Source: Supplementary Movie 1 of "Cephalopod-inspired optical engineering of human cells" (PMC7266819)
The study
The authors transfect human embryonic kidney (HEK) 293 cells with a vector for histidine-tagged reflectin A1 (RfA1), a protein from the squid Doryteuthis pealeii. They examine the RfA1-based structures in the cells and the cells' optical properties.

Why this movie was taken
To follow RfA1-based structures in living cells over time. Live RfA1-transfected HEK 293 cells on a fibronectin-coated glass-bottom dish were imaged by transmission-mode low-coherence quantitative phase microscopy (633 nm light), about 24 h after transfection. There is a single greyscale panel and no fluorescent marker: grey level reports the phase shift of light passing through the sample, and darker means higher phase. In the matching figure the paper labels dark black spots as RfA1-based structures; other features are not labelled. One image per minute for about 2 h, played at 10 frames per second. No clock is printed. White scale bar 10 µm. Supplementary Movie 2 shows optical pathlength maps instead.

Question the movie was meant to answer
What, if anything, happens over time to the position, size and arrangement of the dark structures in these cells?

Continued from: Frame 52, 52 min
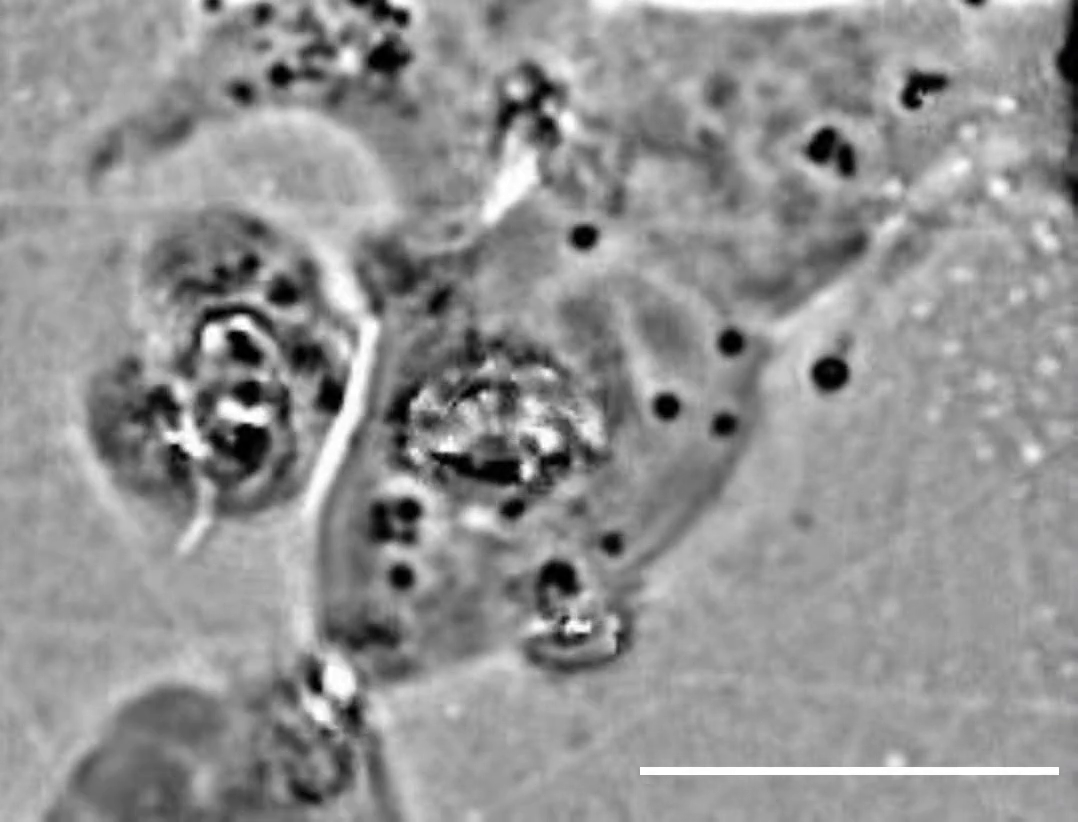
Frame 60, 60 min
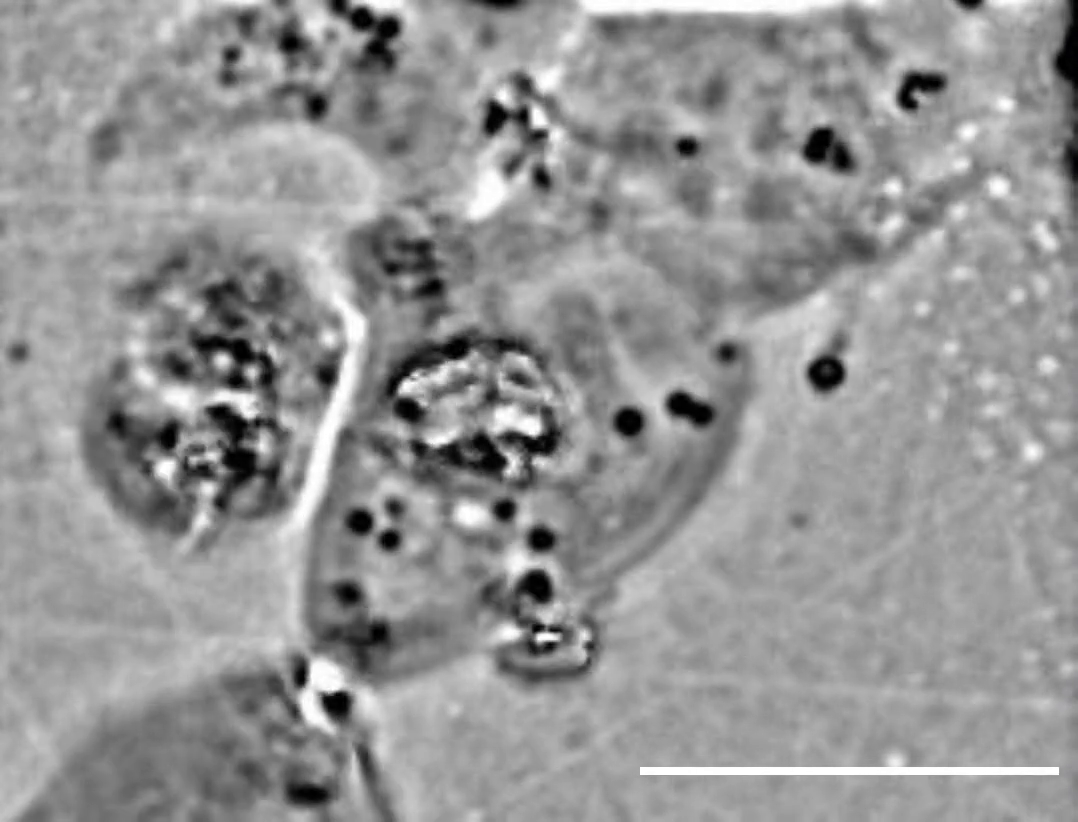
The large cell delivers another dense body to the gathering beside its probable nucleus. One appears over the nucleus at 56 min, advances about 0.7 µm by 57 min, and is probably the fourth member seen by 59 min; its path is uncertain around 55 min. Meanwhile, the body at the free edge pauses, then moves about 0.6 µm per minute beneath the mottled oval from 56 min. Neighbours thus start and stop independently, again favouring motor transport over common flow.

Near the left margin, the packed bodies resemble one enlarged, rounded mass at 56–57 min, yet separate spots reappear by 59–60 min, so they probably overlapped rather than fused. Two small bodies become distinct in the upper-right cell by 55–56 min, one beside the granular junction and one about 4 µm inside, through delivery or entry into focus. The dense body beyond the free edge now carries a short tail pointing toward the upper-right cell.

The left cell's whorl turns granular within a minute at 60 min, but its two thick cores stay where they were in optical path, so this is probably a phase-recovery change rather than rearranged contents. The lower cell blebs again, broadly at 57 min and in small lobes at 58–59 min.

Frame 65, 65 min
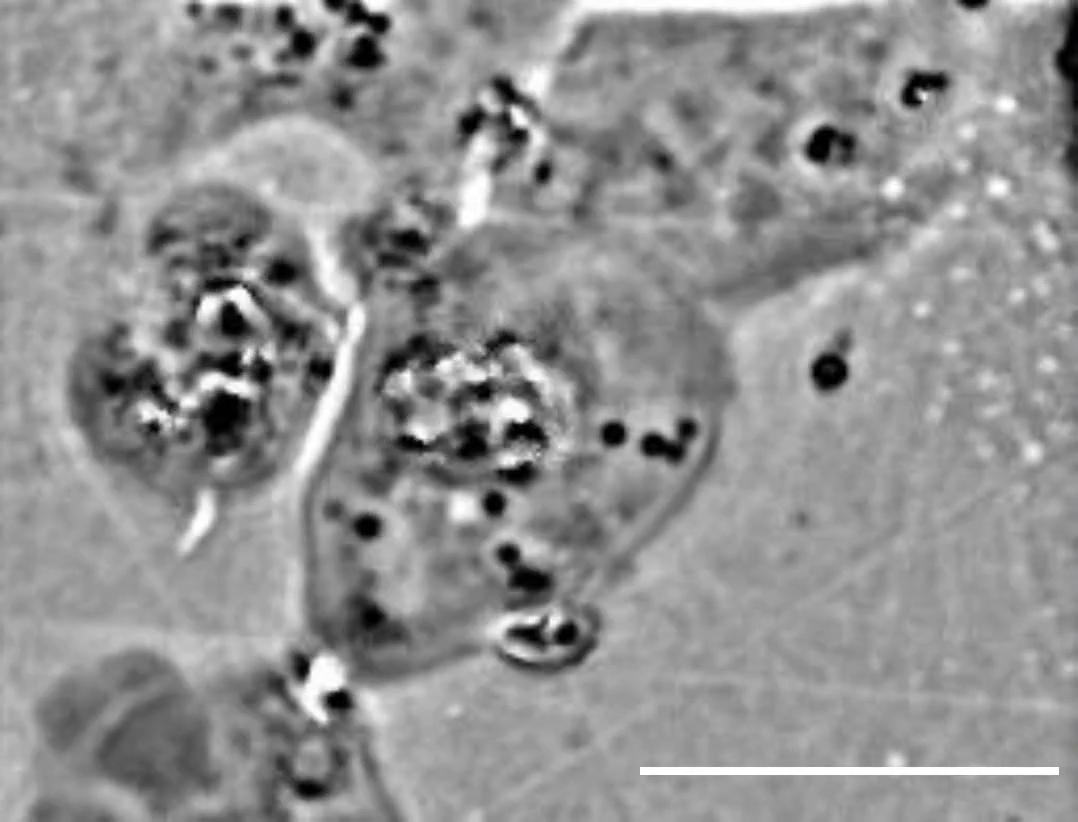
The lower cell keeps blebbing, now in quick succession. Smooth rounded lobes bulge from it at 61–62 min, have gone at 63–64 min, and return at 65 min as several overlapping lobes about 4 µm across together. In other cells, cytosolic pressure pushes membrane off the cortex, then a rebuilt cortex pulls the bleb back within one to two minutes (PMC4632591). No dense bodies are resolved in the lobes, and those at the junction hardly move, suggesting they are held in the cell body.

The large cell brings the body near its free-edge corner down to the gathering by 62–63 min as that edge draws in slightly. All four crowd but remain separable at 65 min. Another closes on the lower-margin group. Near the left margin, two bodies touch at 61 min and part by 62–63 min, again without fusing; one then fades, probably leaving focus.

The left cell keeps two dense cores, one above the other, while its outline grows more lobed; its margin is changing shape more clearly than its contents.

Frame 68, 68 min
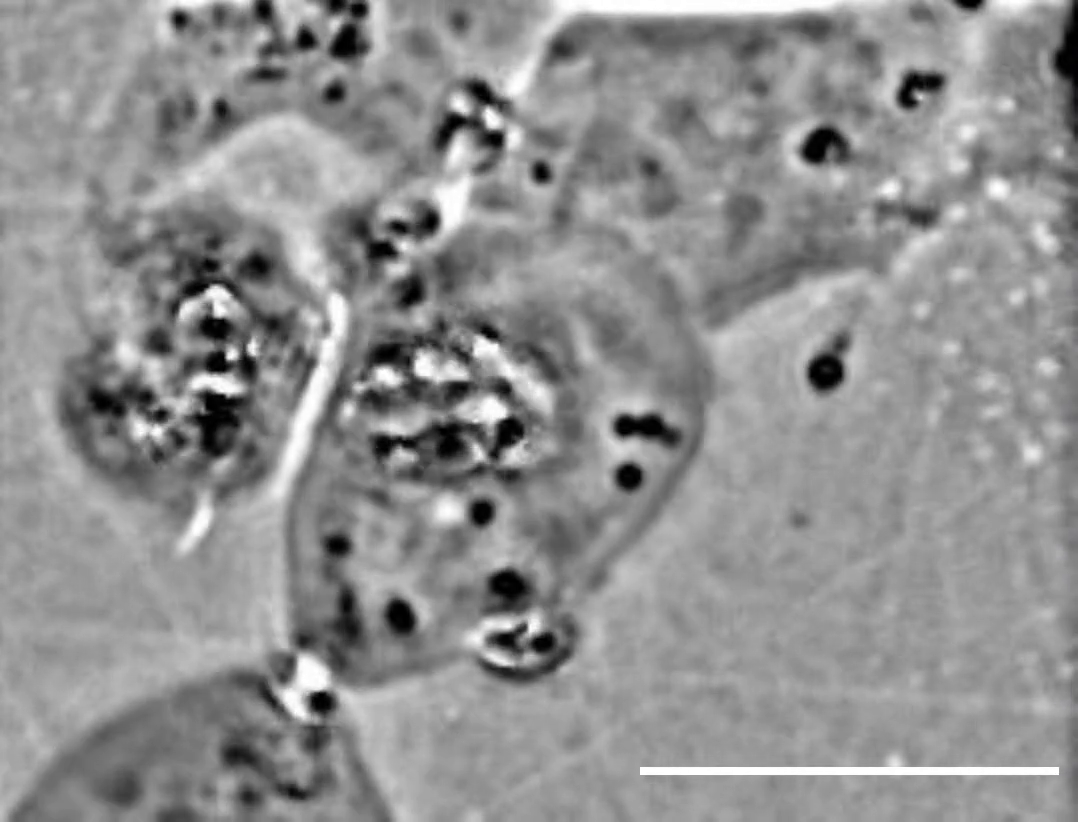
The large cell also moves a dense body from the lower-margin group to the left-margin group. It appears to break contact with its partner at 66 min, covering about 1.7 µm, then another 1.2 µm by 67 min, and slows as it overlaps a fainter neighbour at 68 min. The whole cell creeps only about 0.5 µm, so cell movement cannot explain this run, while the partner's near-immobility again favours motor transport of individual bodies. The enlarged oval at arrival may be overlap, not fusion. Beside the free edge, four bodies spread apart at 67 min, then three line up touching while the fourth stays separate: contact remains reversible.

The lower cell's overlapping lobes give way to one broad, smooth dome by 67–68 min, and a brief bulge on its other side is seen only at 66 min. Pressure-driven blebs have probably merged or shifted, pushing out much of the margin instead of retracting individually. Its granules remain deeper in the cell body.

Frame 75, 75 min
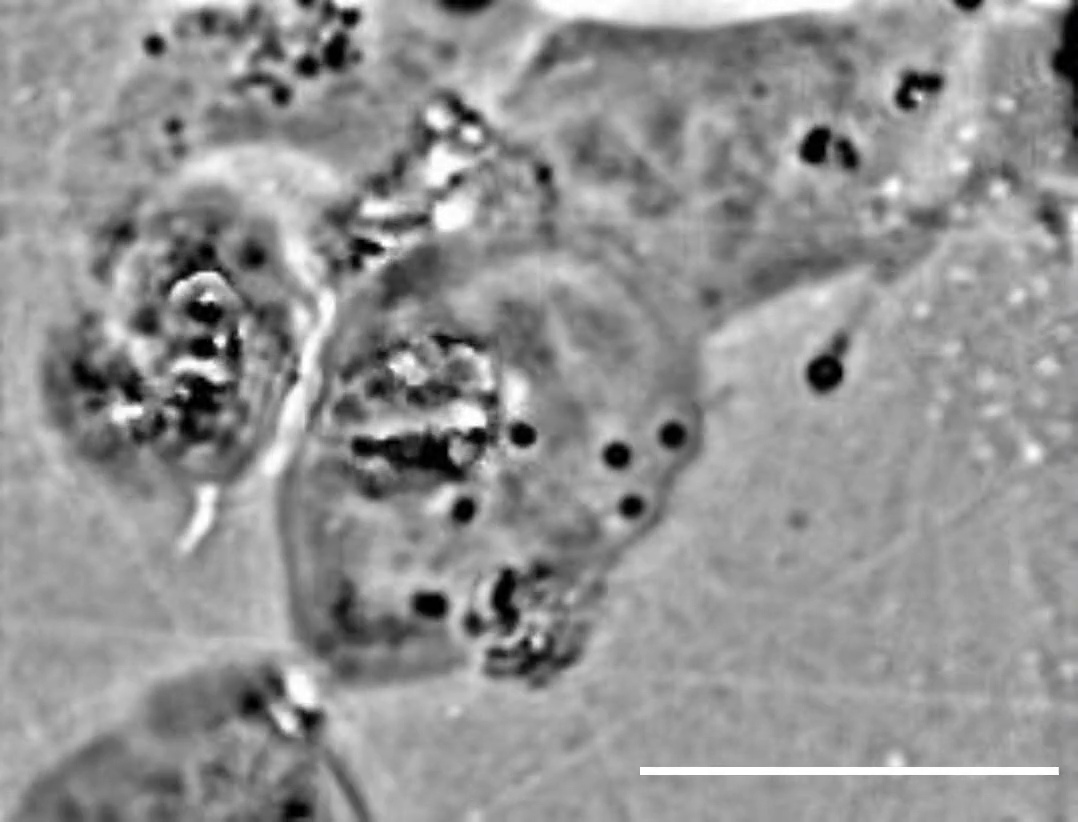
The large cell ferries one dense body from the free-edge gathering toward the lower-margin group, covering about 1.6 µm by 69 min, then about 1.2 and 0.8 µm in the next two minutes. Its three neighbours stay clustered, again favouring motor transport of individual bodies over shared flow. Another leaves by 72–73 min, yet at 74 min a body lies about 1 µm back toward the pair, so this route probably carries traffic both ways. The trio is well separated by 75 min, so prolonged contact still leaves no lasting fusion. Liquid reflectin A1 droplets in a test tube fuse and relax in about a minute and a half at neutral pH (PMC11927725), so such contacts suggest solid or membrane-wrapped bodies, if they are reflectin.

The smooth, lens-shaped body at the lower margin looks granular by 73–75 min, as breaks in the recovered phase there disappear, so the smooth lens was probably an imaging effect over a granular patch. A dense body is now distinct beside the mottled oval.

At the granular junction, a low-phase seam sharpens along the large cell's upper border by 73 min, then blurs, while the upper cells' seam fades, suggesting contacts still open and close. The lower cell keeps blebbing, with lobes on both sides at 69 min and more at 73–75 min.

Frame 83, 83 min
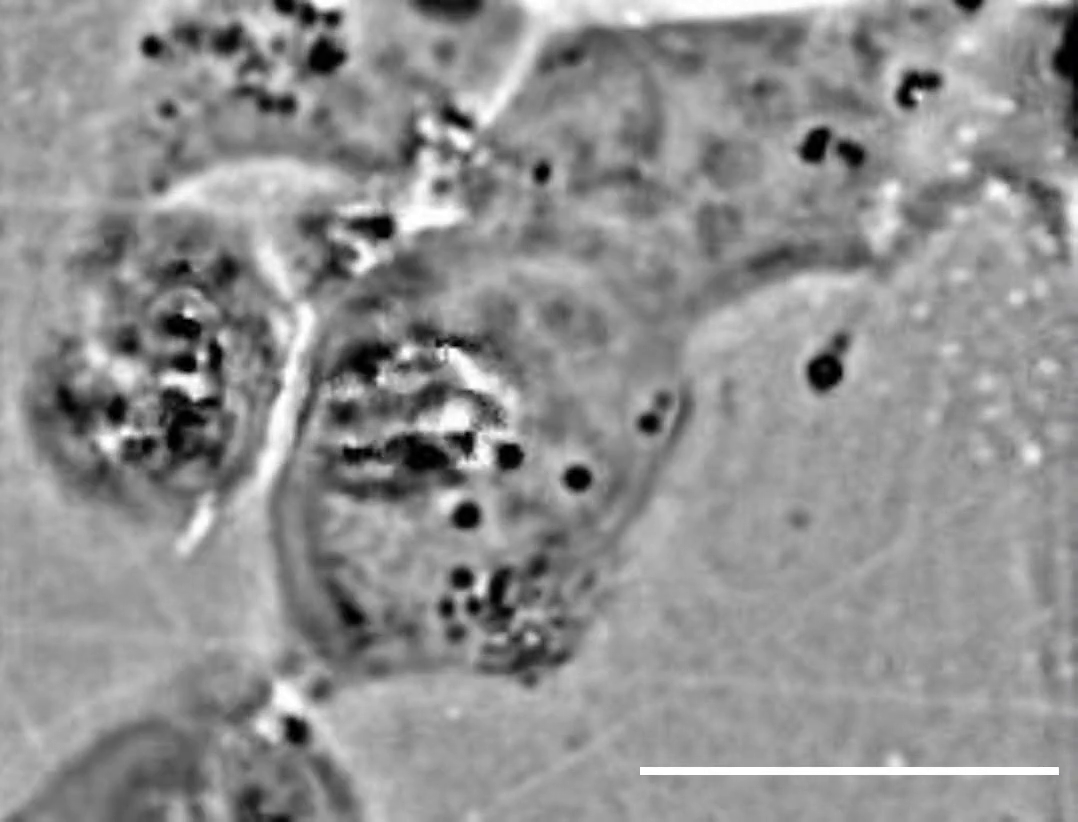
The large cell now disperses the packed bodies near its lower and left margins. The enlarged oval there opens into a row by 76 min. Separate spots scatter toward the left margin at 79–80 min, two crowd into its corner by 82 min, and at least four lie beside the granular lower-margin patch at 83 min. That supports overlap rather than fusion. Identities are unsure, but movement both ways along the margin still fits motor transport.

Of the free-edge trio, one creeps about 1 µm inward, slower than the earlier runs. The other two look like one at 80 min, stand about 1 µm apart at 81 min, coincide again at 82 min and are separate at 83 min, so contact is made and broken within a minute. No new arrival over the nucleus is visible, so the relay may have paused.

The free edge draws in slightly and darkens by 83 min while the opposite margin advances, so the whole large cell is creeping toward the left cell. The upper-right cell's lower edge becomes more concave, probably through actomyosin tension. The upper cells' seam reopens from about 79 min and persists. The lower cell pushes out a round bleb, about 3 µm wide, at 80 min.

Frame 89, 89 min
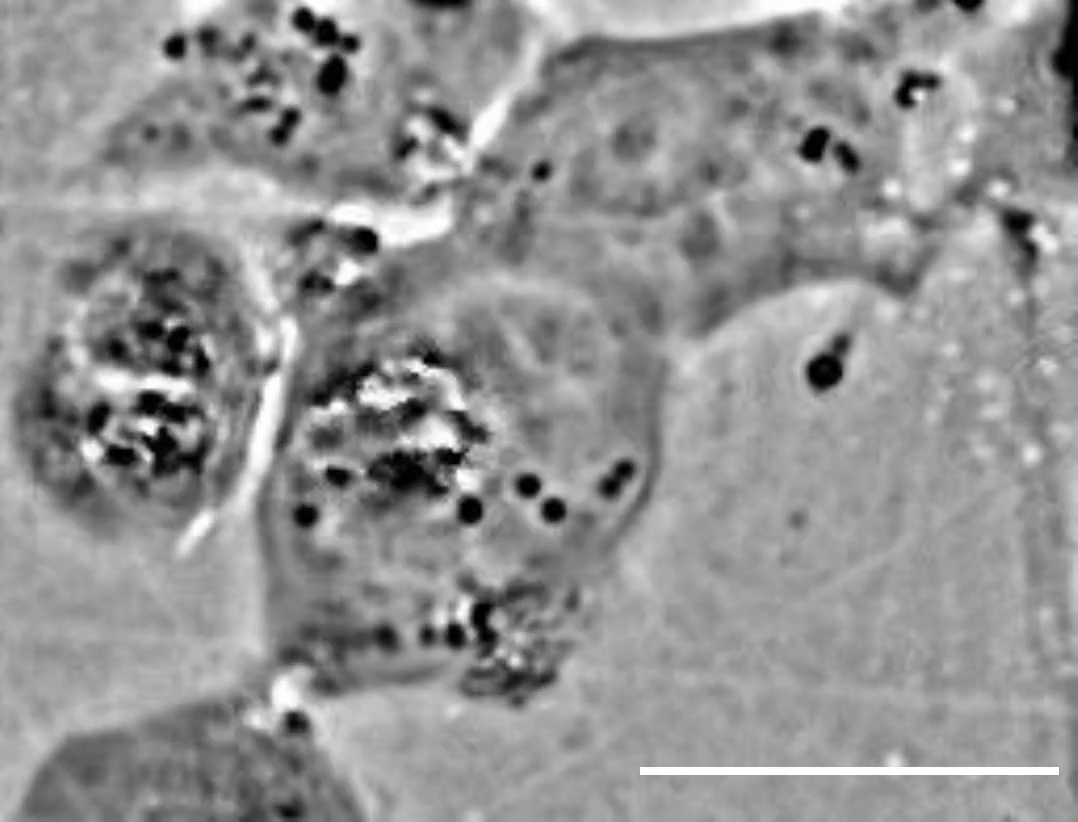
The large cell swings two dense bodies back and forth along its free edge as a unit. The touching pair moves about 1 µm toward the lower margin by 86 min, returns by 88 min, then runs nearly 2 µm down again by 89 min. The edge draws in by less than 1 µm, so retraction cannot explain it all. Opposing motors remain likely, and moving together suggests the bodies are linked or share a carrier. Its two inner neighbours creep to within about 0.8 µm of each other. Another body emerges beside the mottled oval at 84 min and settles near the left margin, while the crowded lower-margin bodies open into a row at 89 min, unfused.

The gap below the upper-left cell lengthens until it divides the granular junction by 88–89 min, leaving a granular patch on each side, so several cells do meet there. The upper-right cell's right margin has thinned almost to the bare-glass signal, opening a pale window beside its hooked dense cluster, which stays in place.

The oval's bands come and go within a minute while nearby bodies stay sharp, so they are largely phase-recovery errors in the cell's thickest region, not moving contents. The lower cell shows a brief bleb at 88 min.

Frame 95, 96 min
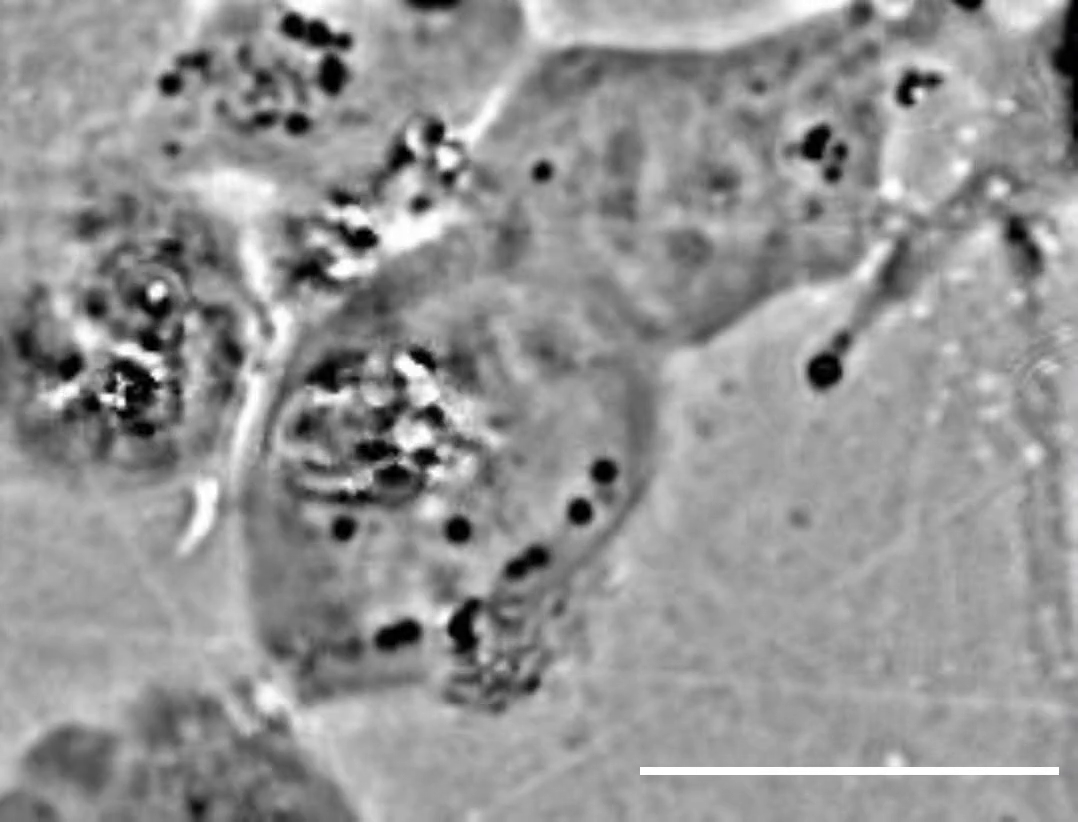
The large cell breaks up its touching pair and spreads its free-edge bodies into a file running toward the lower margin. The pair opens by 91 min, and one body moves down about 1 µm by 92 min, then on to the granular patch by 94 min; another lies against it by 96 min. Two others remain spaced upstream. This argues against the permanent link I suggested at 89 min and favours reversible contact, with motors acting on individual bodies. At the lower margin, the row also regroups without clear fusion.

The upper-right cell's pointed corner withdraws between 94 and 95 min, so the short tail of the stationary dark body becomes a continuous strand reaching back to the cell. That body lies on bare substrate beyond the margin and is probably tied to the cell by a retraction fibre, though a new protrusion could look similar. The pale window beside the hooked cluster also widens, so this cell is pulling in its whole right side.

The gap between the left and upper-left cells closes on its outer side by 95–96 min, so contact there is renewed. The left cell's two dense cores look ringed and speckled, perhaps partly from phase errors, while the lower cell blebs broadly again.

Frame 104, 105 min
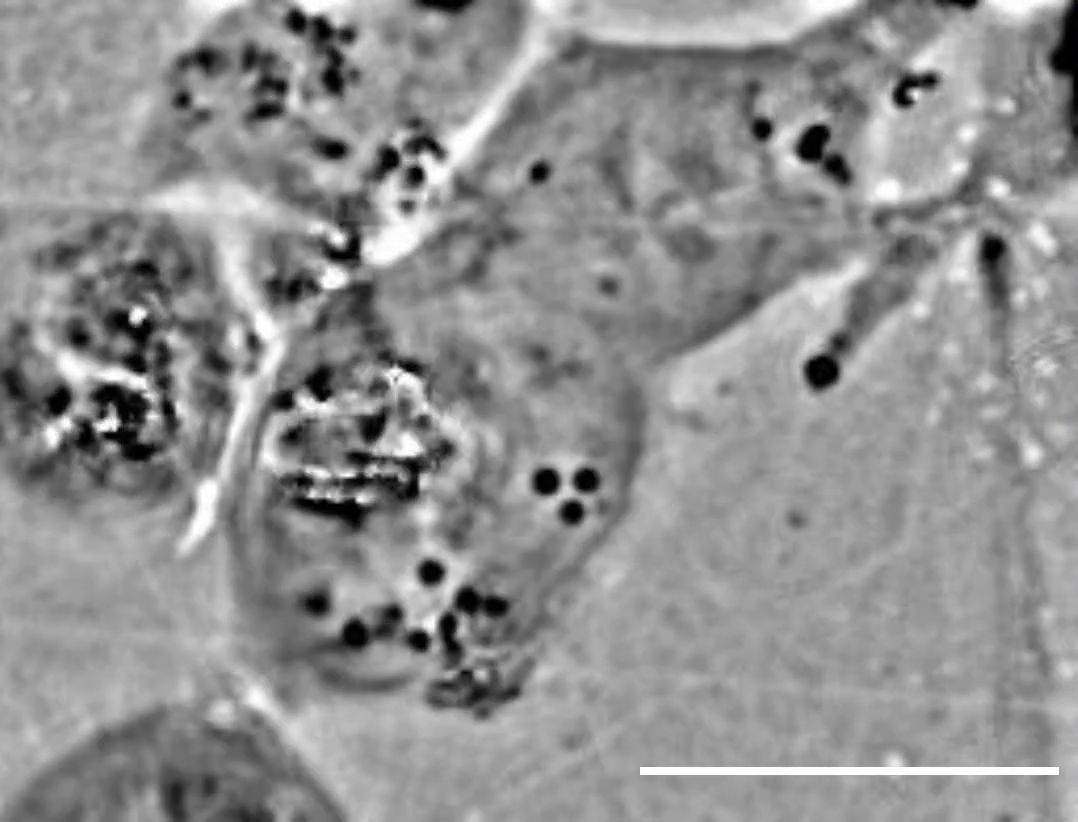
The large cell rebuilds a trio of dense bodies near its free edge. The second body in the file reverses by 98 min, running back up roughly 1.5 µm to touch the uppermost one. A third is distinct by 100 min, origin unclear. They bunch at 102 min, then separate and sit about 1 µm further inward by 105 min. Meanwhile the pair downstream opens at 102 min and probably continues to the granular patch by 104 min. Opposite directions along one margin again favour motors over shared flow. At the lower margin, the joined bodies disperse into at least six separate spots, so fusion still does not follow crowding.

At the junction, this cell's upper border darkens and reaches the lower granular patch from 102 min, probably a renewed contact. The upper patch resolves into discrete bodies at 105 min, so its granularity is partly crowding.

The strand to the stationary body persists, supporting anchorage. The lower cell's dome bulges at 99 min, draws back at 100 min, then re-expands: blebbing continues.

